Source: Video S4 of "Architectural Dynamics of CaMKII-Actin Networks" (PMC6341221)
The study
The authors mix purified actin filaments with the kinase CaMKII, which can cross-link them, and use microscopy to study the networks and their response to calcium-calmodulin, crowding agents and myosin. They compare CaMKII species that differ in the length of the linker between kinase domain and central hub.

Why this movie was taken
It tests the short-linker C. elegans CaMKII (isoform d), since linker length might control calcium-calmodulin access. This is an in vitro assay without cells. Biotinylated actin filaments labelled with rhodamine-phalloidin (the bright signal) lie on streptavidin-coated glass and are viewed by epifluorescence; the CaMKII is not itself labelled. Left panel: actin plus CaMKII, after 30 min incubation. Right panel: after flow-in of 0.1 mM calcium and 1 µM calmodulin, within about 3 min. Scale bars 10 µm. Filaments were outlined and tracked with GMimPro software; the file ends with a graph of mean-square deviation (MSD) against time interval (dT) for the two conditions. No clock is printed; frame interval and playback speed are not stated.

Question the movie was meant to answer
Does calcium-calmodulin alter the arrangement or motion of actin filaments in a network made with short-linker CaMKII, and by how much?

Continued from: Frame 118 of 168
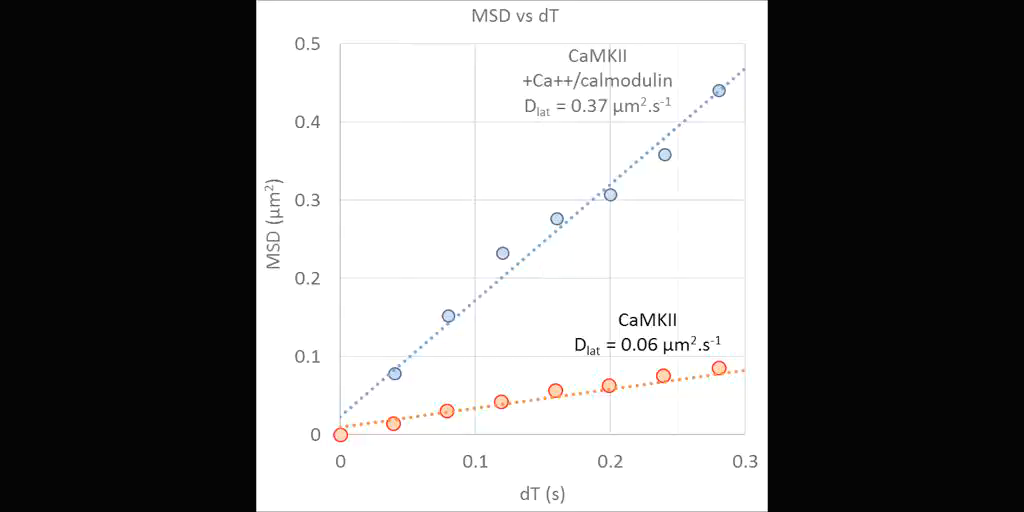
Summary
CaMKII's many actin-binding sites gather purified actin filaments into thick, branching bundles. After 30 min without calcium-calmodulin, the backbone and nodes hold their places to within about 0.1 µm, and only slender connections and one upper arc flex, probably thermally. The raw (frames 1-41), outlined (frames 42-79, 0.00-1.48 s) and tracked (frames 80-117) clips show one recording of about 1.5 s processed three ways, so an event seen in all three is a single event.

Within about 3 min of calcium-calmodulin flow-in, the bundles are absent and thin filaments fluctuate within tenths of a second in diffuse haze. One strand swings its upper end about 2 µm over 0.60 s (to 1.20 s), an arm curls into a hook (about 0.4-0.56 s), and others fade in and out, probably by crossing focus. This fits calmodulin loosening CaMKII's hold on actin, although the dissolution itself was not filmed. Some filaments return to the same places, perhaps held by residual CaMKII or biotin-streptavidin. Tracking reports 0.06 µm²/s before and 0.37 µm²/s after (frame 118).

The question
Yes: calcium-calmodulin is associated with changes in both arrangement and motion. Thick bundles give way to thin, scattered filaments (frames 1, 41, 72), and apparent lateral diffusion rises about sixfold. At 0.28 s, MSD is about 0.44 versus 0.085 µm² (frame 118). The images agree without tracking: between 0.04 and 0.6 s apart, the network's actin pattern hardly loses similarity (correlation 0.90 to 0.79), while the pattern after calcium-calmodulin loses most of it (0.59 to 0.23). The short linker therefore probably does not prevent calmodulin from acting. In the study's myosin movie, a C. elegans CaMKII network likewise stays an even mesh for over 4 min and is coarse and clumped after calcium-calmodulin.

The movie answers "by how much" only partly. It shows two endpoints, without a calcium- and calmodulin-free flow-in control, error bars or a long-linker comparison. Washout could remove bundles. Bundles followed directly move far less than the network's tracked MSD (about 0.003-0.02 µm² at 0.28 s), so marker jumps probably dominate that value, and many markers after calcium-calmodulin lie on grain (frame 95). The direction of change is secure; the factor of six is not. Slower or incomplete release cannot be judged.

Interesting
1. After calcium-calmodulin, two filaments meet at a central focus through most of the recording, forming a bent line about 8-9 µm long (to 1.48 s). Some CaMKII may still cross-link actin there, but a surface anchor or chance crossing is equally plausible. Confidence is low. Labelled CaMKII, and filaments without biotin, would test this.

2. Before calcium-calmodulin, slender strands fluctuate while the nodes they join stay put. Rigidity may thus depend on local bundle thickness and cross-link density. The pattern is clear, but its cause is moderately uncertain, because surface anchors also restrain nodes. Varying the CaMKII:actin ratio and measuring fluctuations against bundle thickness would help.

3. The calcium-calmodulin MSD points rise fast to about 0.12 s, more slowly to 0.24 s, then fast again at the last point. The slowing hints at tethers or neighbours restraining filaments, but the last point argues against a plateau, and seven points without errors cannot decide. Longer tracks of sparsely labelled filaments, with and without biotin, could reveal one.

